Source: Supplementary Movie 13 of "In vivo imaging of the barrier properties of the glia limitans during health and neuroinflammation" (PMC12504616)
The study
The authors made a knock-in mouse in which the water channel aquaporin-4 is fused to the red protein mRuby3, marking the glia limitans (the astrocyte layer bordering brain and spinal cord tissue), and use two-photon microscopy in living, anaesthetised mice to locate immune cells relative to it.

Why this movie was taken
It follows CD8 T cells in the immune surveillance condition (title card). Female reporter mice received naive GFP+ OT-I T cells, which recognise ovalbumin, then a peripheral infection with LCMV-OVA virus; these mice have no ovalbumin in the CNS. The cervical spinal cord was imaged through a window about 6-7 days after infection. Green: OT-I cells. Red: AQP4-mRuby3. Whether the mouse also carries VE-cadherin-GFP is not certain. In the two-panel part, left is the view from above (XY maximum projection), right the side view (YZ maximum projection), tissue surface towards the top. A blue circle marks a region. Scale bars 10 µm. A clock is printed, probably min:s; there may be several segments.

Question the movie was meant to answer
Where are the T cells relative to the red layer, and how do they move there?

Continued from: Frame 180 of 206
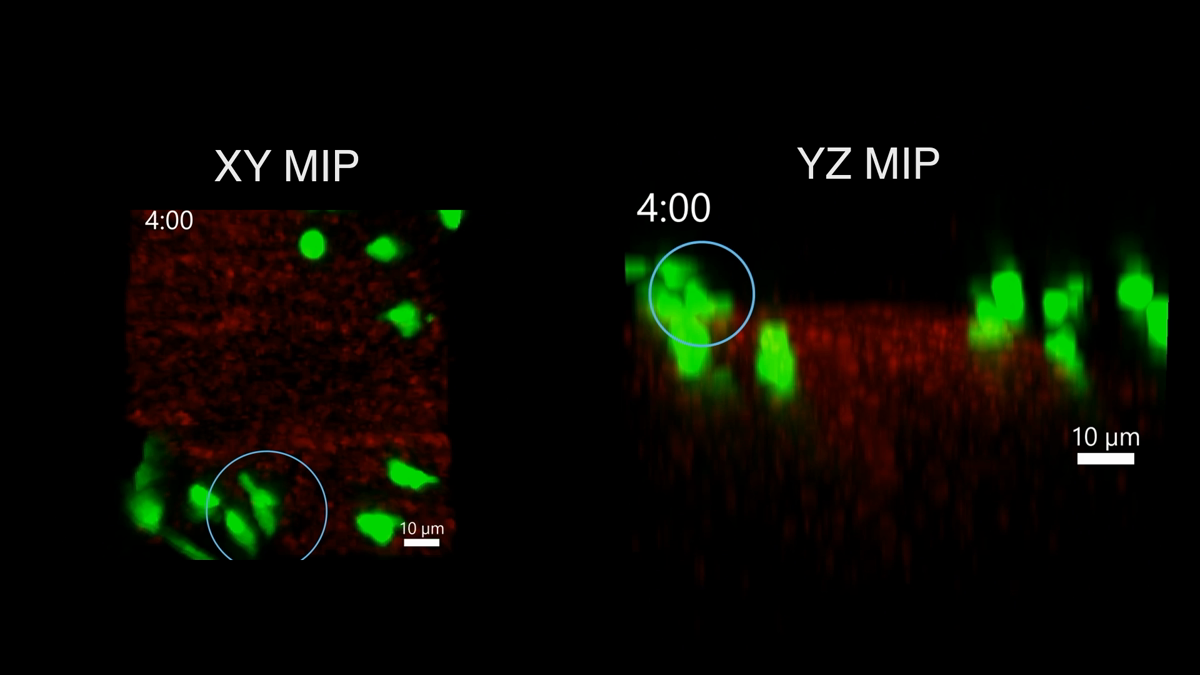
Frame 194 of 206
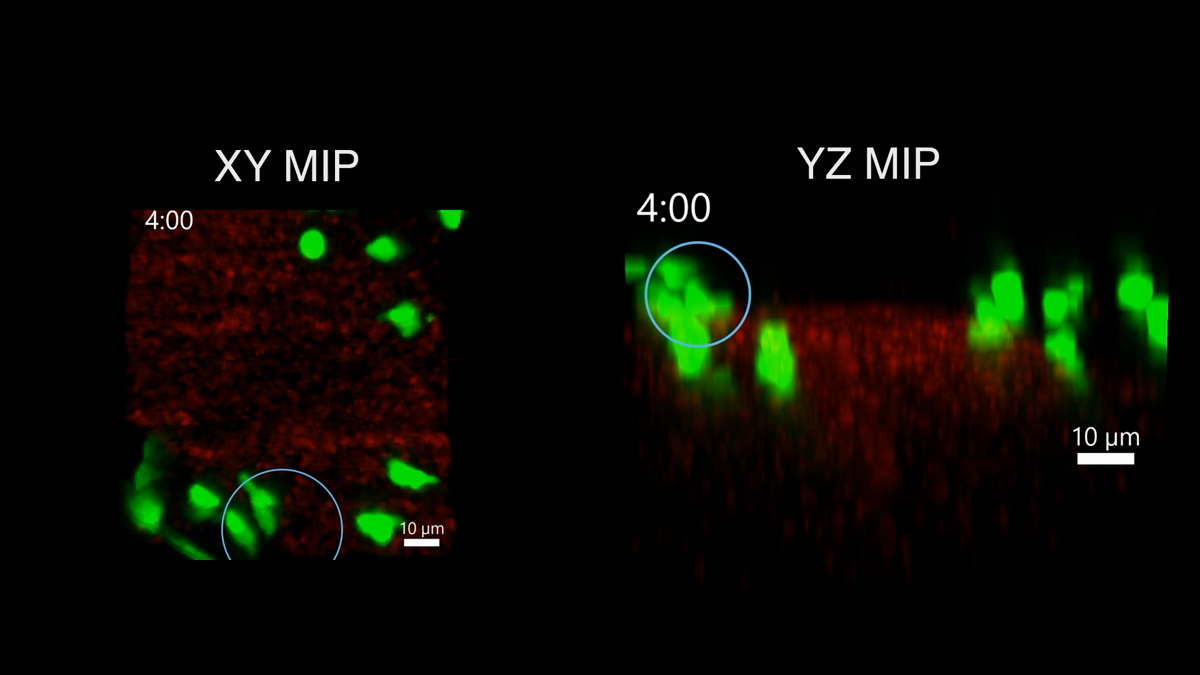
The OT-I cells and the glia limitans are held at 4:00: cell shapes and depths do not change, so the stillness is not evidence of antigen arrest. Only the marker slides, in the direction the circled cell has been travelling and toward the edge of the imaged volume. This may anticipate another step, after which part of the cell could leave view.

The held view limits how confidently the circled cell's front can be placed. From above, its front half is dimmer than its middle, which could mean a thinner protrusion or one lying slightly deeper. In the side view the cells around it fuse into one cluster, so its front and the parallel neighbour cannot be told apart in depth. The low body beneath the cluster continues smoothly from earlier positions and still fits the cell advancing from the far lateral side. It gives no evidence that the circled cell's front is dipping, and no crossing of that cell is shown.

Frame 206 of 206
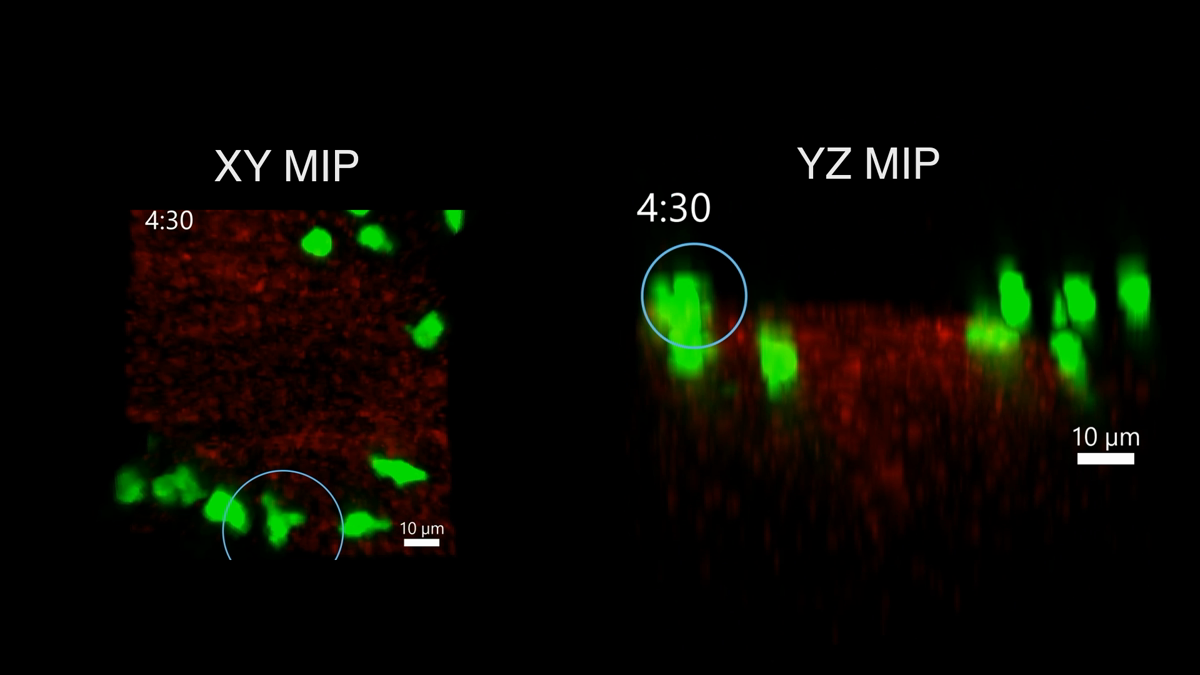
The circled OT-I cell keeps advancing, but its single axis breaks up again into three arms: a process behind, a front, and a new side lobe. Its body shifts about 8 µm, so it is still crawling; probably several actin-rich protrusions now compete, as at 0:00 and before the earlier surge. A neighbour closes in from the opposite side, drawing a thin process behind it, so the cells share no single flow direction. About six cells now line the margin beside the AQP4-poor patch.

In the side view, the circled cluster still straddles the AQP4-mRuby3 edge without sinking, though overlap hides the cell's exact depth. The deeper body stays at its level and fits the bright elongated cell over AQP4-positive tissue on the far side.

The fast neighbour, now about 75 µm from its start, lies lower again. Its bright body began above the AQP4-mRuby3 edge and is now mostly at or below it, about 6-7 µm lower overall. The edge visible near it also falls by roughly half that amount, so surface slope accounts for part. The rest could be further curvature across the field, a dip, or real passage inward, and the projection cannot decide.

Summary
Activated CD8 T cells patrol the spinal cord border, where AQP4-mRuby3 marks the astrocyte endfeet of the glia limitans. At 0:00 most OT-I cells lay on or above this layer. Between real time points, 30 s apart, they changed shape and crawled. The circled cell travelled about 12 µm/min on a nearly straight path, blunt front leading and thin rear process trailing. Its front split at 2:00, the body slowed at 2:30, and it surged forward on almost the same heading at 3:00. It stretched a rear process at 3:30, withdrew it at 4:00 and became three-armed at 4:30. Actin protrusion and myosin contraction probably drive this cycle, though neither was labelled. A neighbour crossed about 75 µm of the field at 17 µm/min, while another rounded up and barely moved from 2:00. Cells gathered beside the AQP4-poor area, mostly between 3:00 and 3:30. Sustained motion of most cells fits search without antigen arrest. In an earlier study of the same OT-I/LCMV-OVA model, CD8 T cells crawled faster during surveillance than in neuroinflammation (PMC10511632).

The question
Partly answered. Most OT-I cells are at or outside the AQP4-mRuby3 edge and crawl along it; no crossing is proven. Side views at frames 60, 105, 120 and 164 show position; frames 75, 90, 105, 150, 165 and 180 show movement. The side view is not a strict Y projection: it is turned about 20° and drawn in perspective. With that allowed for, the circled cell matches in both views and stays at the edge until overlap hides it late on. The bright bodies 5-15 µm lower (frames 120, 164, 206) mostly match cells on the far lateral side of the field, where the projected edge is no local reference. They may lie in parenchyma, a perivascular space or on a falling surface. The fast neighbour is the one followed cell that clearly lowers against the edge, by about 6-7 µm (frames 75 to 206). Slope explains part of this. Without a pial marker, the subarachnoid and subpial spaces cannot be separated.

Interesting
1. By 4:30 about six OT-I cells line one side of the field, beside the AQP4-poor area; at 0:30 one lay there. This could be a vessel-associated route, local attraction or chance. The gathering is clear, its cause is not. Test: dextran-filled vessels, collagen imaging, longer recordings and chemokine-receptor blockade.

2. The circled cell's front splits, yet it holds its heading. Stable polarity or a guiding fibre or vessel could explain this. Confidence is moderate for one cell over 4.5 minutes. Test: track many cells with an actin reporter, faster sampling and collagen imaging, then perturb Arp2/3 or myosin II.

3. The fast neighbour goes from above the AQP4-mRuby3 edge to mostly at or below it while moving toward the side where other cells also look low. The deep body from 3:00 entered from that side and did not sink further. A curved surface is the simplest common cause; entry past the barrier is possible. Confidence is low. Test: single optical sections along each track, height measured to the local astrocyte surface, vascular dextran, and laminin staining of the same site.

